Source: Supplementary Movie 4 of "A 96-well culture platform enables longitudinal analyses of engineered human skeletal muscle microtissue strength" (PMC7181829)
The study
The authors cast a 96-well silicone (PDMS) plate in which each well holds two flexible vertical micro-posts. Primary human myogenic progenitor cells in a hydrogel form a 3D muscle microtissue anchored around the posts. The authors use movies of the posts to measure force without removing the tissue.

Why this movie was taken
It illustrates the measuring method. It is a single bright-field view of one micro-post, filmed with an iPhone SE on a microscope under 10X magnification, while the microtissue receives high-frequency (20 Hz) electrical stimulation from two needle electrodes placed behind the posts. No fluorescent marker is used; the reddish colour is not a reporter. The blue box is drawn by a custom Python computer vision script that tracks the post. Playback is 10 times faster than real time. There is no clock or scale bar; the day of differentiation is not stated, no drug treatment is mentioned, and parts of the post and tissue are not labelled.

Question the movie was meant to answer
Does the micro-post change position during electrical stimulation, in which direction and how often, and does the box stay with it?

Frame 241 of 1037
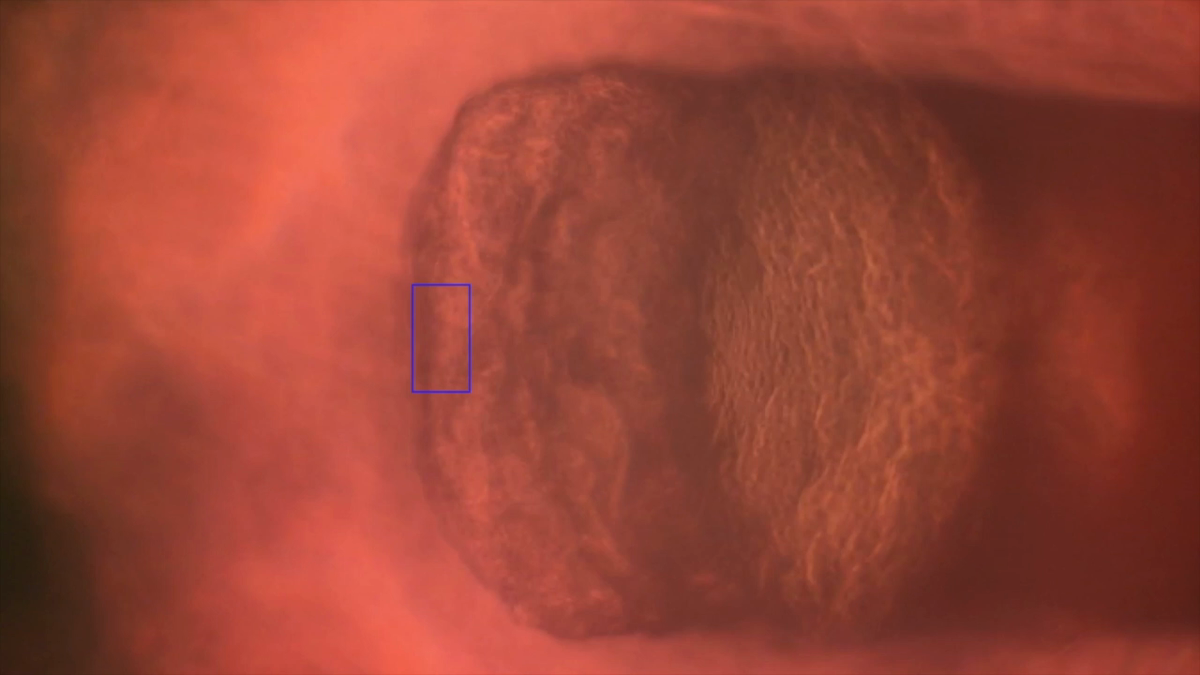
Engineered human skeletal muscle is anchored to one of its two elastic posts here, and the silicone post serves as its force gauge. Myogenic progenitors cast in hydrogel normally fuse into multinucleated myotubes, which align between the posts because the anchors hold the tissue under tension. When a pulse depolarises a myotube, its voltage sensors open calcium release channels in the sarcoplasmic reticulum; calcium binds troponin and myosin pulls on actin. In skeletal muscle at 20 Hz, calcium and force usually cannot fall fully between pulses, so twitches sum into a sustained, tetanus-like pull. That pull should bend the post toward its partner, and elastic recoil should return it when stimulation stops. Because the post's stiffness can be calibrated, displacement reports force.

The ridged oval face is probably the end of the post, since low-magnification views of the same platform show such a face inside a dark shaft rim. The rounded, rough body between it and the tracking box is then probably tissue looped around the post's outer side, as such tissues wrap their posts (PMC7906603), and the dark band is tissue heading toward the other post. None of these is labelled here. I call the outline under the box the post's outer edge, because it stands in for the post. Individual myotubes and striations cannot be resolved, so fusion and maturity cannot be judged. One frame cannot separate resting tension from active contraction, nor show whether stimulation is on; this edge position is only a reference.

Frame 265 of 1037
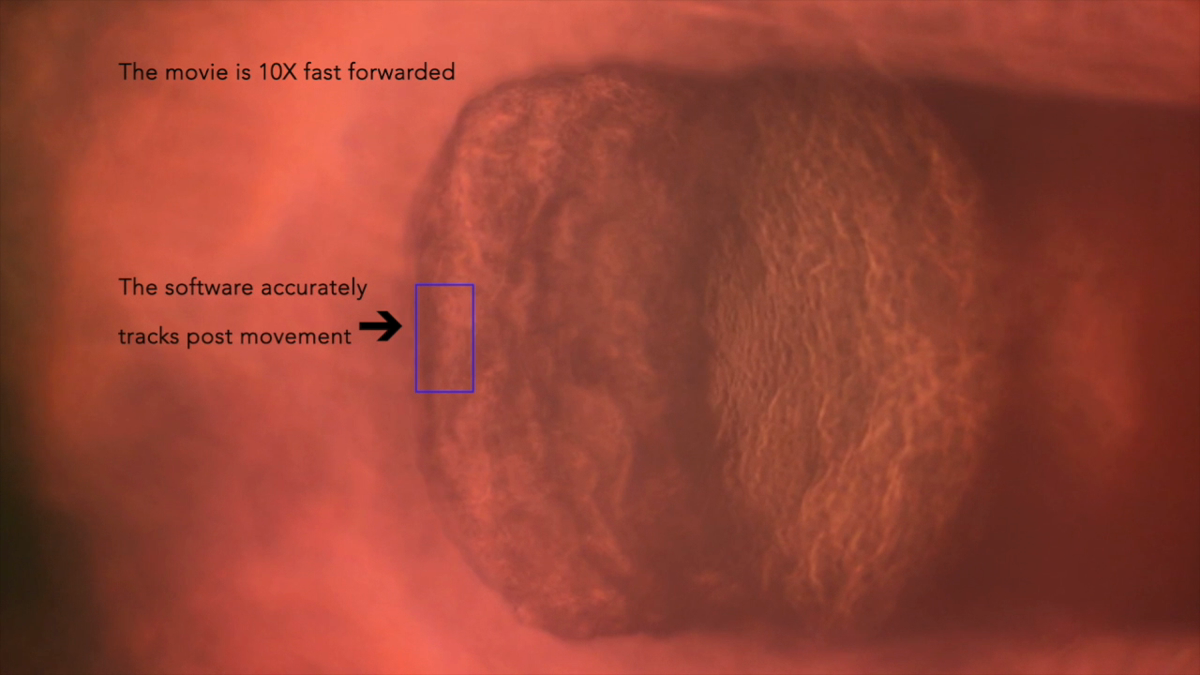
The muscle tissue and its elastic post hold a steady balance for most of this interval, then the post appears to start yielding toward the tissue. Its outer edge stays in place until just before the current frame, when the edge and the tracking box shift together by about a twentieth of the box's width toward the dark band. That direction fits myotubes beginning to shorten and adding active force to resting tension, as expected if stimulation has just recruited them. The earlier steady position is therefore probably a resting baseline.

The shift is small and seen only at the end of the interval, so drift or a one-step tracker adjustment remains possible. A larger displacement followed by recoil would support contraction. At tenfold playback, individual 20 Hz twitches could not be separated anyway.

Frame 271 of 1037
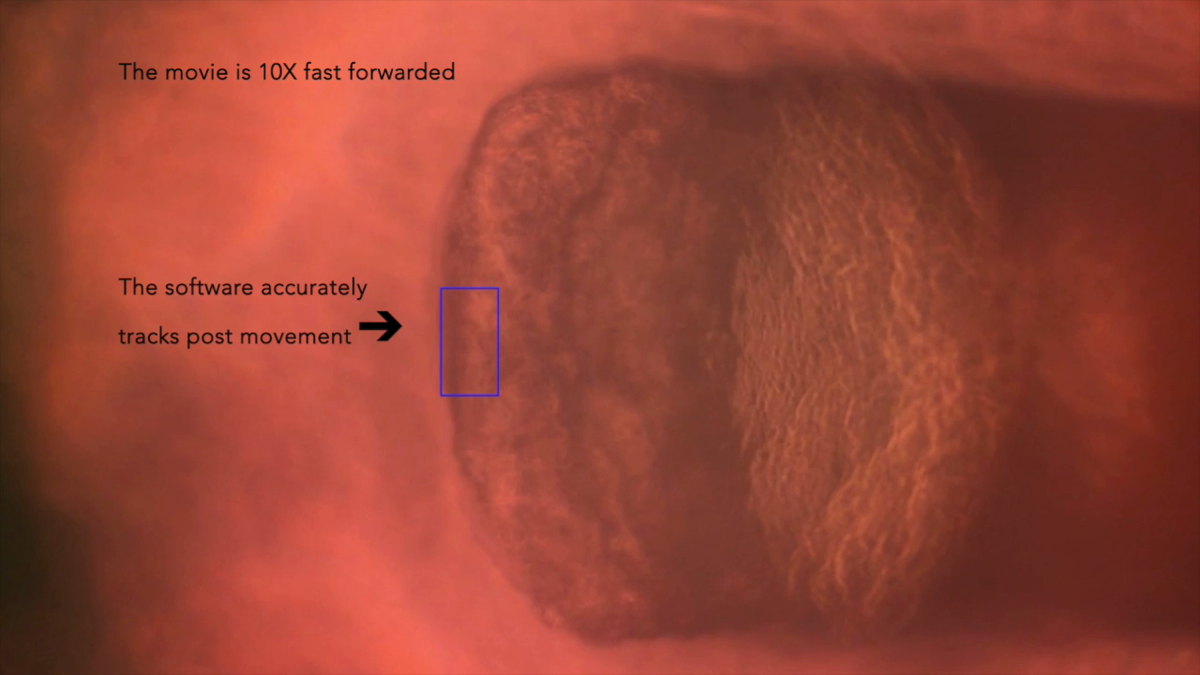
The myotubes are now probably contracting together, pulling the elastic post further toward the dark band of tissue. The post's outer edge shifts by nearly half the box's width, most of it in one quick step mid-interval and then more slowly. The ridged surface nearer the band moves about as far, so the whole post end is being displaced, not just its edge deforming. The surroundings stay nearly still, which argues against stage drift, and the box follows the edge, so the earlier worry about a tracker step can largely be dropped.

A fast rise that slows fits fused twitches: calcium stays high between 20 Hz pulses, more cross-bridges attach, and force climbs until the bent post's elastic resistance balances it. The slight change in surface texture may mean the post is tilting through focus as it bends. No recoil has appeared yet, so whether this is a plateau or still rising is unsettled.

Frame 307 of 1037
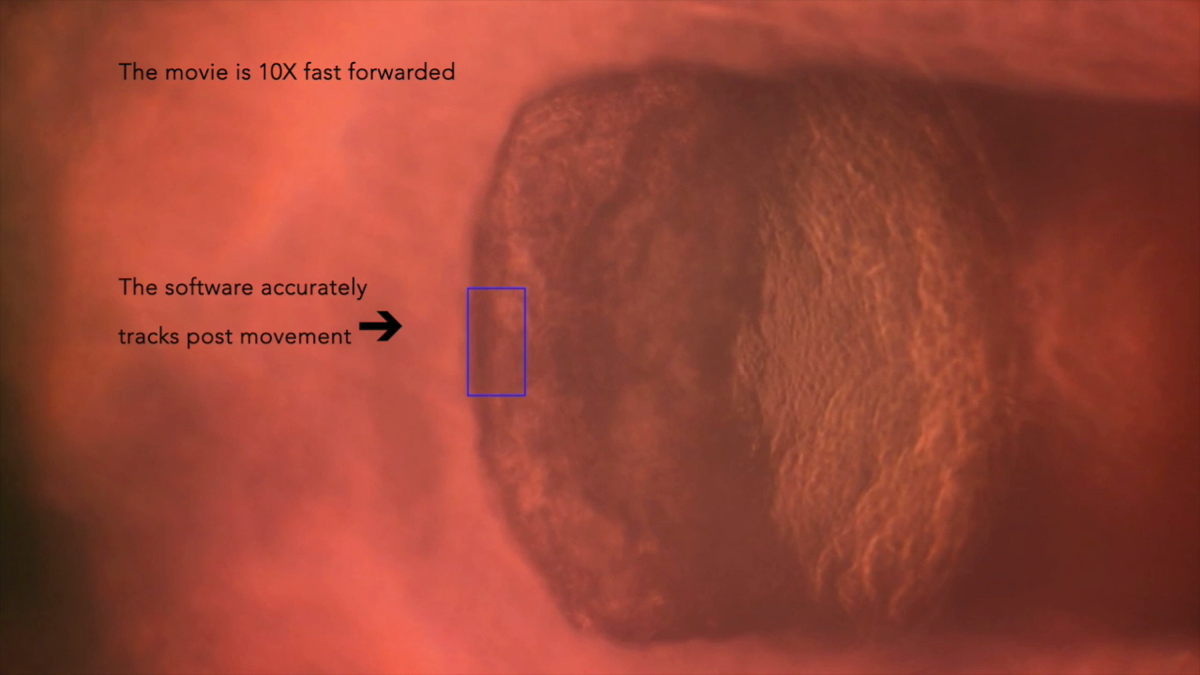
The myotubes keep pulling and are approaching a plateau, which settles the last note's question: force was still rising then and is now close to balanced by the bent post. The post edge moves toward the tissue by nearly another half box width, mostly in the first half of the interval, and then only creeps. It does not slip back, so there is no visible sign of relaxation or fatigue.

Sustained calcium release under 20 Hz pulses probably keeps the thin filaments switched on, so cross-bridges cycle continuously. As the post bends it resists harder, and displacement slows. The late creep could be a little more force, or viscoelastic yielding of hydrogel and tissue under constant force; edge position cannot separate these.

Features on the ridged surface move about as far as the edge, and a patch of it sharpens, consistent with the post moving as a unit while tilting through focus. The box stays on the edge, so the gauge still reads true.

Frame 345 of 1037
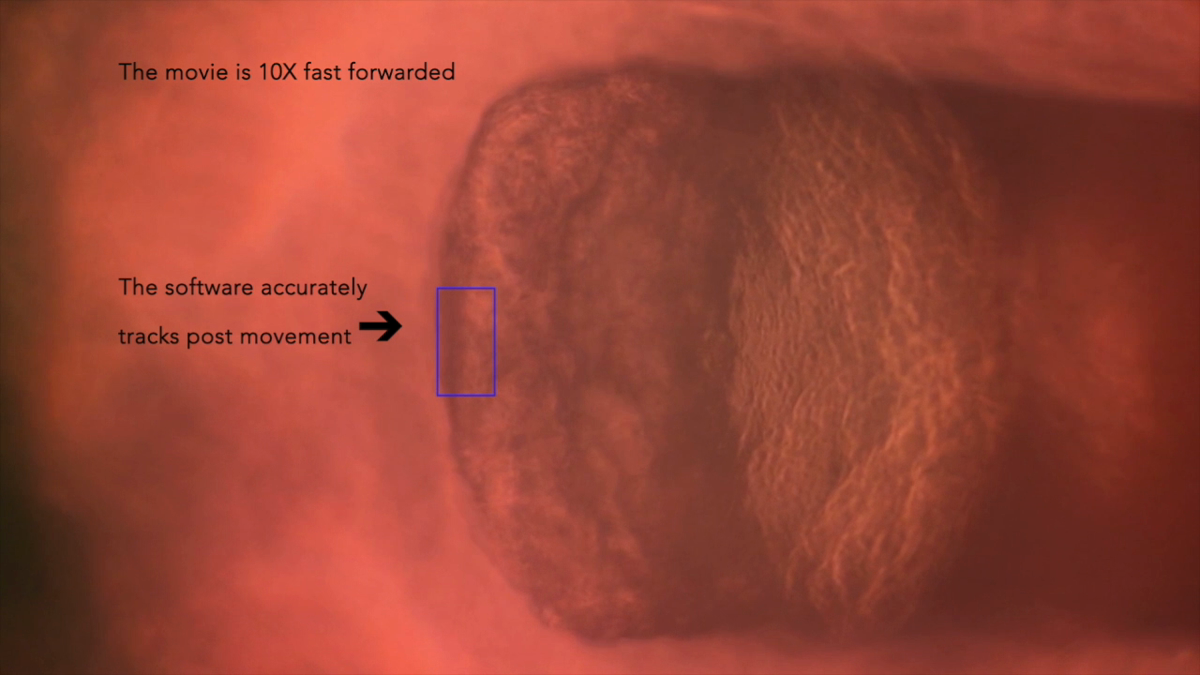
The muscle tissue is now losing force, and the bent silicone post springs back away from the dark band of tissue. The plateau holds briefly, then the post's outer edge slips back slowly and speeds up, returning by about half a box width, roughly half of the earlier pull. The ridged surface moves the same way while the surroundings stay still, so this is the recoil that the contraction reading predicted, and the box follows it.

As calcium is pumped back into the sarcoplasmic reticulum, thin filaments switch off, cross-bridges detach and the post's stored elastic energy restretches the tissue. The fall is more gradual than the first quick pull. It may be relaxation after stimulation ended, slowed by immature calcium uptake or viscoelastic hydrogel, or fatigue during continued pulses; with no stimulus marker, these cannot be separated. The post has not reached its resting position, and the edge is still moving.

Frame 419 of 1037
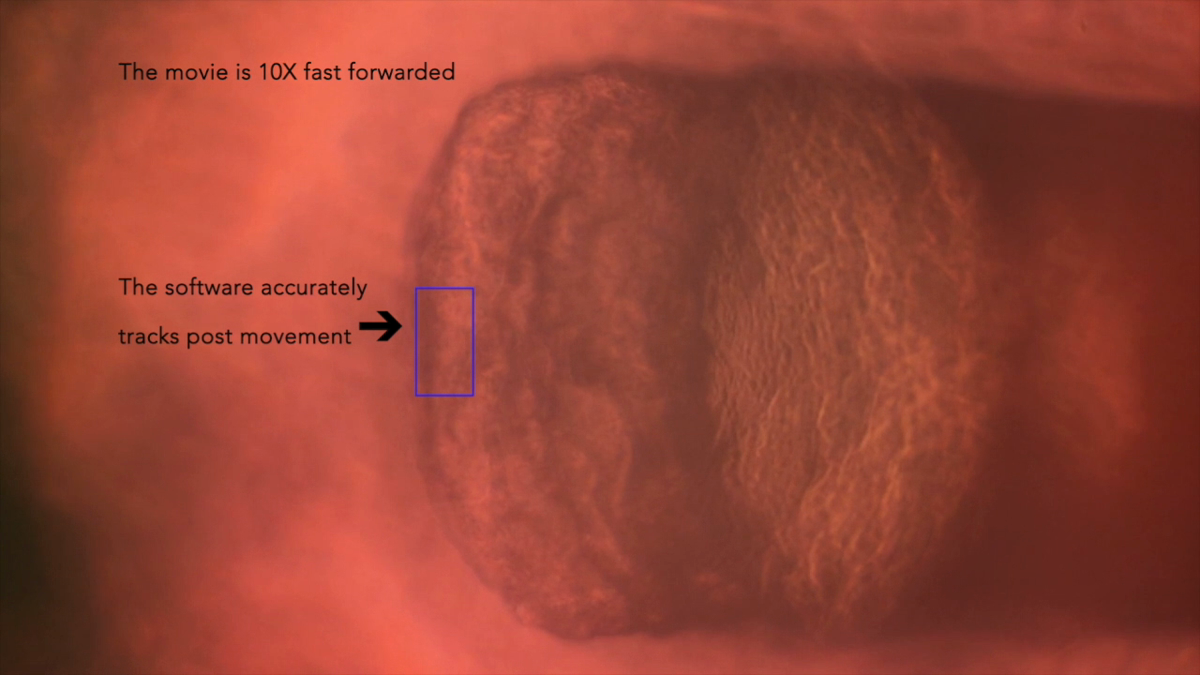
The muscle tissue gives up most of its remaining active force, and the post settles into a new balance near rest. The post's outer edge recoils away from the dark band by a little over a third of the box's width, mostly early on, then slows and is almost still by the end. The ridged surface shifts the same way and folds on the post end change sharpness, consistent with the whole post tilting back. The box stays on the edge.

As cross-bridges detach, the straightening post has less stored elastic energy to restretch the tissue, so recoil slows. Summing the earlier shifts, the post is probably slightly short of its starting position, which could reflect residual tension or slow viscoelastic recovery of the hydrogel.

At typical video rates this tail would last many seconds in real time, far longer than calcium clearance usually takes. That weakens my earlier suggestion of slow calcium uptake and favours viscoelastic recovery or fatigue under continuing pulses. A prompt second pull would argue against deep fatigue.

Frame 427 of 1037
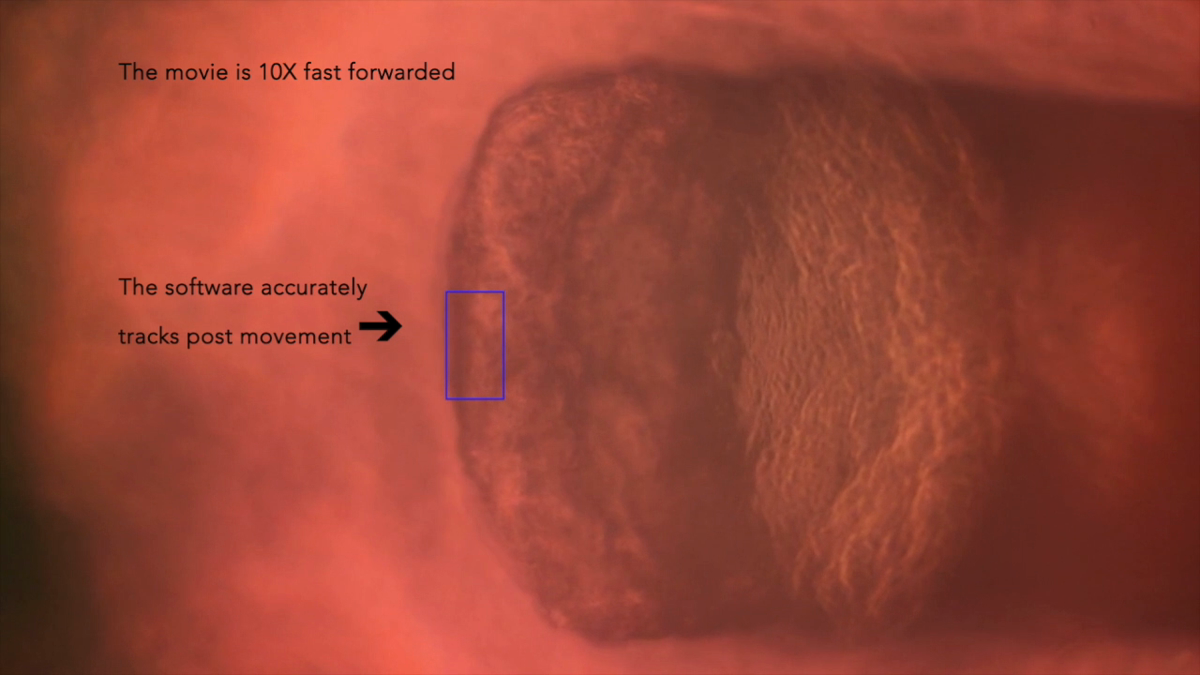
The muscle tissue contracts a second time, and the elastic post bends toward the dark band again. The post's outer edge moves by about half a box width, fast at first and slowing by the end, in nearly the same span as the first quick pull. The inner margin of the ridged surface travels almost as far while the surroundings stay still, so the post itself is being displaced, and the box follows it.

This prompt, similar-sized pull suggests that a new pulse train has depolarised the myotubes and that calcium release and cross-bridge cycling are still largely intact. It argues against deep fatigue, so the earlier recoil was more probably relaxation after stimulation paused, with a viscoelastic tail, than failure under continuing pulses. The stimulus itself remains unseen.

The slowing probably marks twitch summation approaching balance with the post's elastic resistance, but the edge is still moving, so this contraction's peak cannot yet be compared with the first.

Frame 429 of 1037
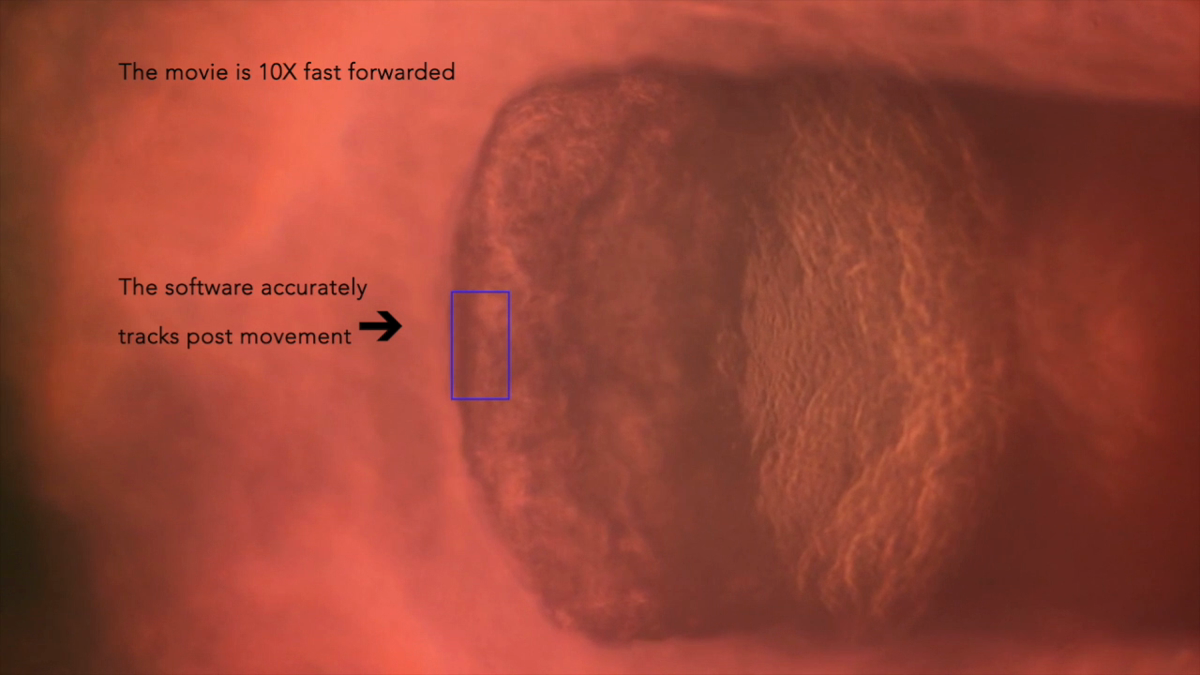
The muscle tissue adds more force to its second contraction, bending the elastic post further toward the dark band. The post's outer edge advances by slightly less than a tenth of the box's width, and the ridged surface shifts by a similar amount while the surroundings stay put. The post is therefore still moving as a unit, and the box stays on its edge.

This advance is only slightly slower than in the frames just before it, so the contraction is still developing rather than at balance. Cross-bridges probably keep cycling under raised calcium, while the bent post and the hydrogel in series take up more of each extra bit of shortening. At usual video rates the interval is under a second of real time, too short to establish a plateau. The first contraction also kept creeping after its quick rise, and more creep here would not be surprising.

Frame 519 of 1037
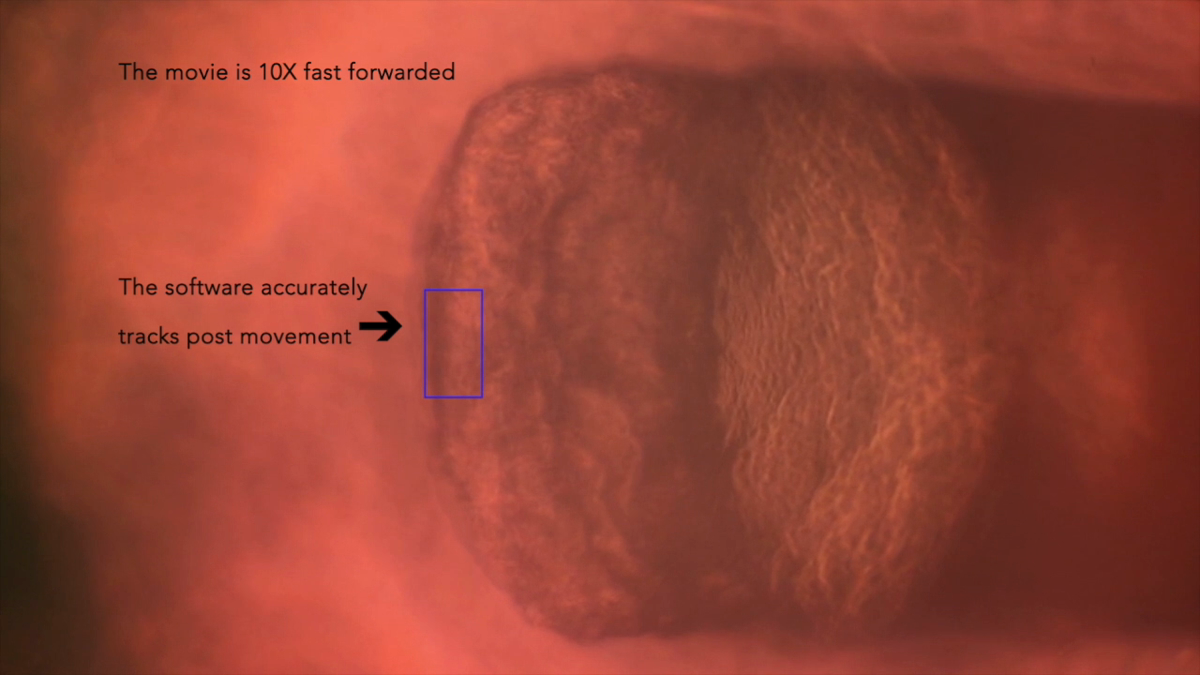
The muscle tissue completes its second contraction and then relaxes, so the post has now gone through two pull-and-recoil cycles. The post's outer edge creeps toward the dark band by about another third of the box's width, slowing steadily to a brief plateau. It then recoils by about four-fifths of the box's width, starting slowly, moving fastest midway and slowing by the end. The ridged surface returns with it and the box stays on the edge, although the edge blurs as the post probably tilts through focus.

Summed shifts put this pull at close to one box width, similar to the first, which suggests that excitation, calcium release and cross-bridge cycling recovered between contractions. The repeated shape fits separate stimulus trains, with calcium reuptake and cross-bridge detachment letting the post restretch the tissue. The post is still slightly short of its pre-pull position, so recovery, probably including viscoelastic hydrogel recoil, is unfinished.

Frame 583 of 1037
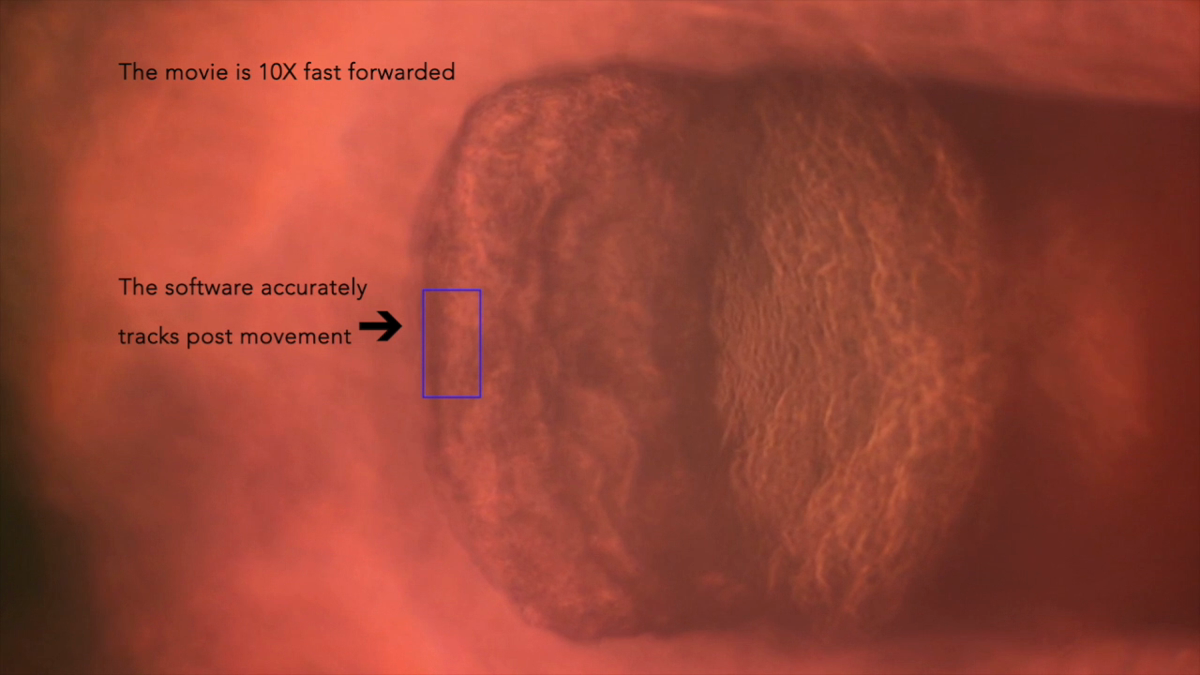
The muscle tissue finishes relaxing from its second contraction, makes one small pull that fades, and is starting a stronger one in the current frame. The post's outer edge first recoils by about another eighth of the box's width, slowing to a turning point around mid-interval. Added to the earlier recoil, this nearly cancels the second pull, so the recovery I called unfinished is now essentially complete, consistent with cross-bridges having detached and the hydrogel having recovered most of its viscoelastic strain.

The edge and ridged surface then move together toward the dark band by slightly less than a tenth of the box's width, and slip back by more than half of that before the movement resumes at the end. The surroundings stay still, which argues against stage drift, and passive recoil alone would not reverse direction. The brief rise and slower decay look like a weak contraction, perhaps spontaneous or of a few excitable myotubes, although a mechanical disturbance cannot be excluded. The final step is faster than this small rise, so it probably marks fresh, broader recruitment.

